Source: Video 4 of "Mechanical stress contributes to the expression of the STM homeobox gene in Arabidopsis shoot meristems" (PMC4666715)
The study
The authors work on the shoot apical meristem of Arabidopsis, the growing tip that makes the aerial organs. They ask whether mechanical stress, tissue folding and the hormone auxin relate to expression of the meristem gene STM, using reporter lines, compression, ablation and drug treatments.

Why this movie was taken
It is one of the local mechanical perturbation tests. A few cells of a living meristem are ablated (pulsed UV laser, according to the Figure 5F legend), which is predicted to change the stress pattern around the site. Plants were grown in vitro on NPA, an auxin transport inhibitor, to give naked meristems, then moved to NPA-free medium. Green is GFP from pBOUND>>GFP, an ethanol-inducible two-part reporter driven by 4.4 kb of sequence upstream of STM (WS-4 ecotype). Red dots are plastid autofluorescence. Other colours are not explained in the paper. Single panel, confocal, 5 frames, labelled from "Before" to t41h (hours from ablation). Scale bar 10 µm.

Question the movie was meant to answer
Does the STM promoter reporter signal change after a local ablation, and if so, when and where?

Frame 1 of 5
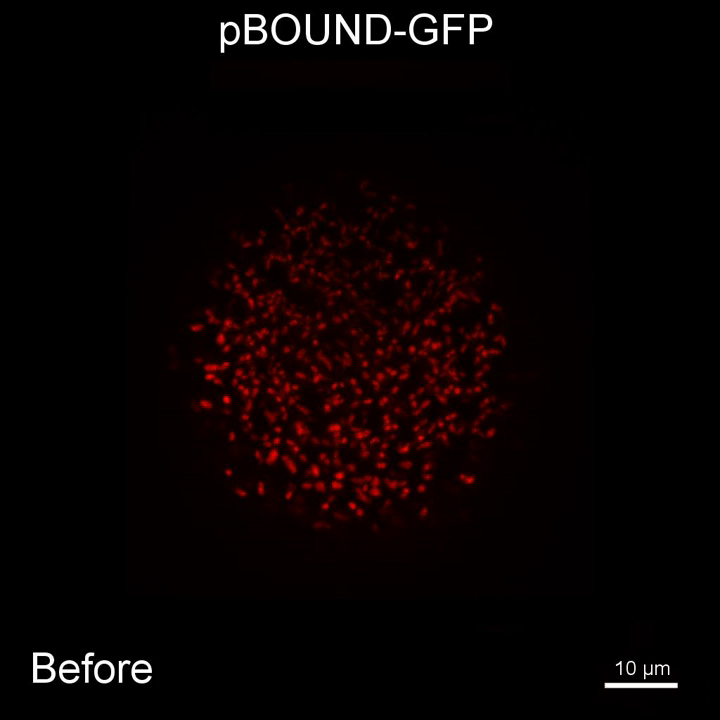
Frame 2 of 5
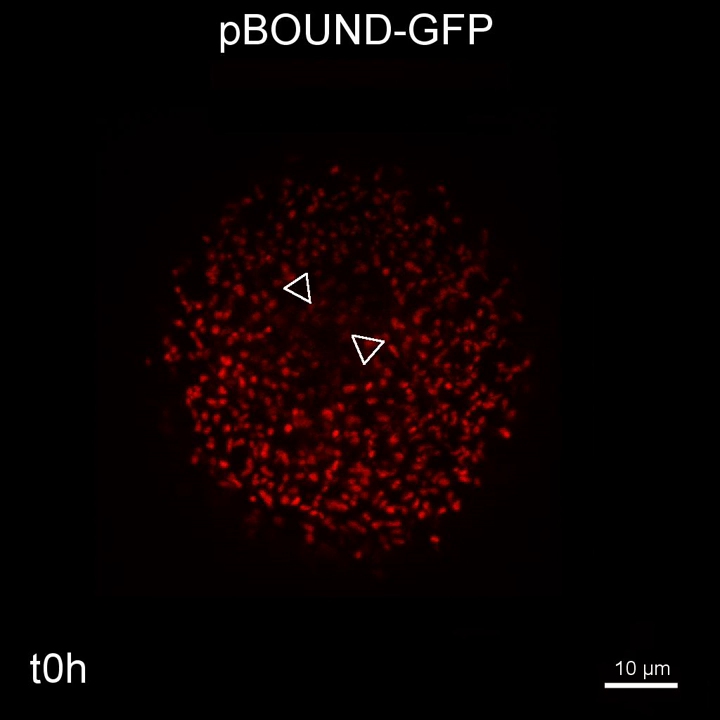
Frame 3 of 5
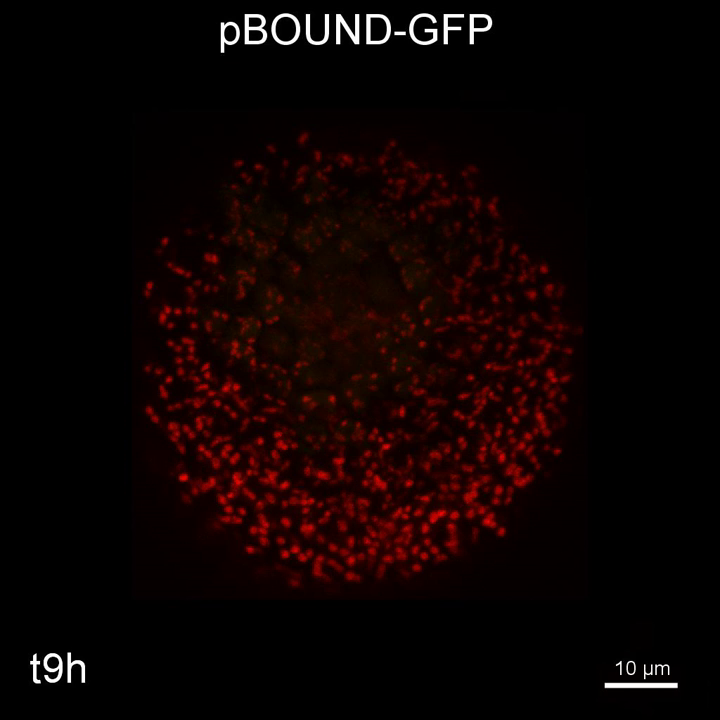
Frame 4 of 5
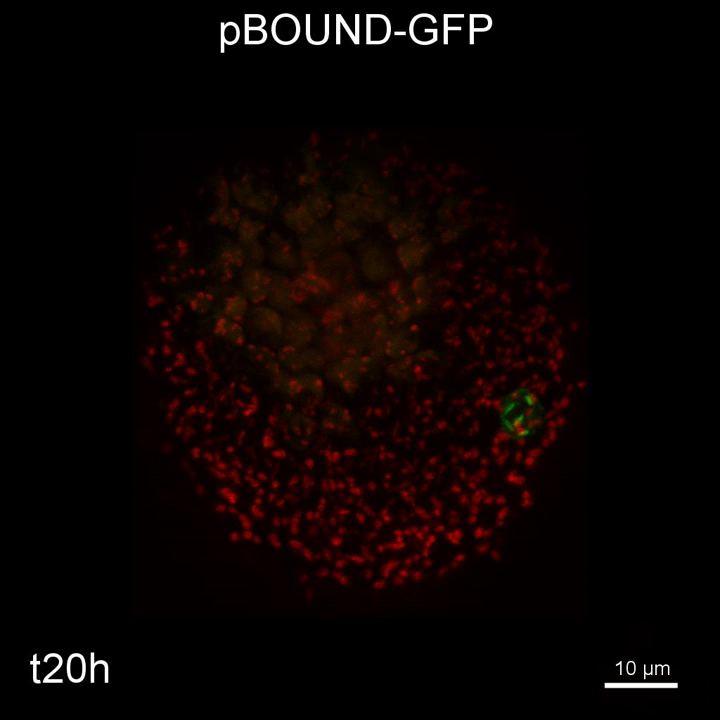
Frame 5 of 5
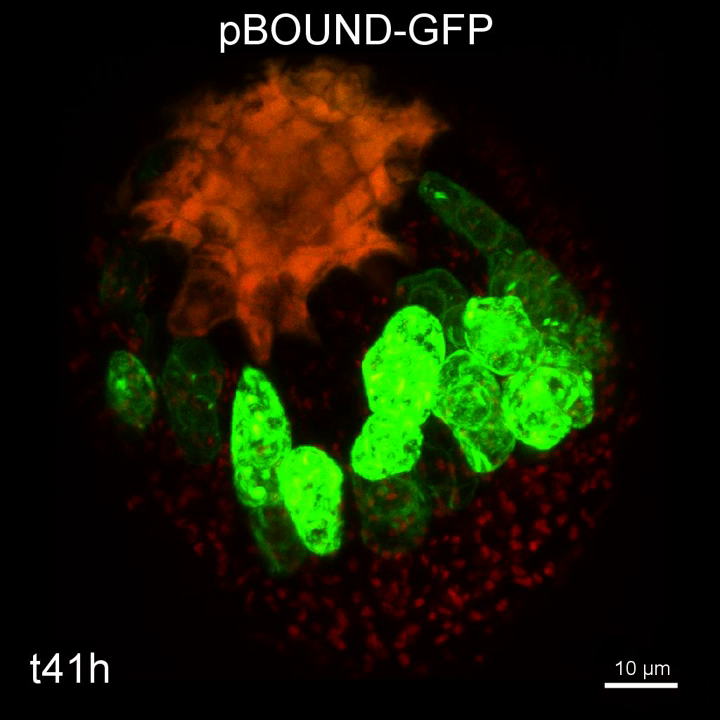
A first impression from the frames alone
GFP-negative cells at the wound edge also appear enlarged, so swelling and reporter activity may be separate responses. Seen: smooth, rounded unlabelled lobes roughly 10 µm across indent the dead mass and contain a few plastids, so they are probably living cells. They are wider than the roughly 5-7 µm of cells seen earlier. Inference: release from dead, turgorless neighbours may let all edge cells expand, while only cells set further back activate the promoter fragment. Swelling alone would then be insufficient for reporter expression. This separates free-space expansion from the cue that switches on the promoter.

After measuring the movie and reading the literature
Dark bays beside wound are not proven swelling
In one meristem, rounded unlabelled areas with plastids lie beside the killed patch 41 hours after ablation, but only one of four measured bays is wider than 10 µm and no cell outlines are visible, so the movie cannot show whether wound-edge cells swell without switching on the reporter.

The tests that would decide this finding cannot be run here: the movie has no cell outlines, viability dye, depth or induction control. What follows is one meristem at one time point.

A patch of an Arabidopsis shoot meristem was killed by laser, and 41 hours later bright STM-promoter GFP cells lay on one side of an orange dead mass. The first reader saw dark rounded lobes between the two and proposed that edge cells swell without switching on the reporter.

The dark bays are there. Their rims are smooth arcs, plastids lie in the central dark area, and GFP is essentially absent there. Of four bays with a usable fit, one is 11.4 µm wide; the others are 7.4, 7.0 and 4.6 µm. No wall is visible inside the dark area, which is too large for one normal cell. An arc along a dead margin is not a cell outline.

The last frame has a wider scan field and broader plastids, so I checked for hidden magnification. The dead-cell pattern of frame 4 fits frame 5 at a scale of 0.96 with correlation 0.61, against 0.22-0.29 at scales of 1.2 and above; frames 3 to 4 were the working control. The scale is probably sound.

Mapped back to 20 hours, 0 of 4 bays lie over tissue that showed dead-cell haze, and by eye two projecting dead cells match prongs between bays. This speaks against living cells having grown into dead ground. Faint dead cells could be missed, and enlargement elsewhere is not excluded.

Several measurements favour the first reader. Plastids are sparser in the dark area (7.5 against 14.1 per 100 µm²), and the cusped arcs resemble bulging cells. Most of the rim is GFP-free: about 95% has no GFP within 2 µm and 73% none within 5 µm. Yet GFP comes within 0.63 µm at its closest, so position at the edge does not by itself exclude expression.

The paper says induction is uneven around ablations, and pin1-6 ablations with this reporter look patchy. That patchiness explains the dark bays is my inference. The same frame is Figure 5F, without comment on the bays in the passages read. No other opened movie shows cell outlines around an ablation. Neighbour responses to ablated cells are known in roots and shoots.

So the dark bays are partly confirmed as described. That they are single swollen cells, and that swelling is separate from promoter activity, remain untested.

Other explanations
1. First reader's reading: swollen, GFP-negative edge cells. For: one 11.4 µm arc of four, concave cusped rim, low plastid density, mostly GFP-free rim. Against: 3 of 4 arcs are 4.6-7.4 µm, no walls are visible, and 0 of 4 bays occupy ground with dead haze at 20 h; this last speaks against growth into dead space, not against enlargement as such. Probability 0.25.
2. Gap or collapsed, non-fluorescing surface with deeper plastids seen through the projection. For: darkness, low plastid density. Against: several plastids look sharp. No z-stack to decide. Probability 0.2.
3. GFP present but too dim or too deep. Against: dim GFP cells nearby are visible at the same gain. Display scaling limits this. Probability 0.05.
Wrong-scale artefact: unlikely given the registration, unless dead tissue shrank by the compensating factor; wider field and plastids speak for it.

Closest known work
Nearest opened: PMC4666715 (source; passages and figures): same image, uneven induction stated. What is left as new is only an untested suggestion that wound-edge cells are larger and GFP-negative.
PMC2957402 (passages opened): ablation in the Arabidopsis shoot meristem; PIN1 and microtubules reorient around the wound. Same tissue and perturbation; no swelling-versus-STM comparison in the passages read.
PMC6506278 (passages opened): root laser ablation; living cells inward of collapsed ones divide and daughters fill the wound. Same: a neighbour response. Differs: root, division rather than swelling, no STM.
PMC6900583 (opened with word search): root ablation review; no match for expansion, turgor or swelling terms.
Expansion of root cells beside ablated cells is recalled from memory; a title search did not return that paper, so it is an untested lead.

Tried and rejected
Hidden 1.3-fold zoom of frame 5 (wider field, broader plastids and noise): judged unlikely after registering the dead-cell pattern, with frame 3 to 4 as positive control.
Rim curvature, frame 4 against 5: skew -0.76 to 0.81, in the direction bulging would give, but the masks come from very different signal levels; not relied on.
Dead mask area 725 to 983 µm²: same mask problem, so no claim of growth or shrinkage.
Nearest-neighbour spacing of haze blobs (3.57 µm): detector splits cells; not used as cell size.
Largest inscribed circles (11.5, 11.3 µm): span merged background, and the left one overlaps dim cells. They would agree with "about 10 µm" if taken at face value.
Largest GFP component merges many cells through a halo, so GFP contact distances are approximate; dim GFP cells are partly missed by the mask.

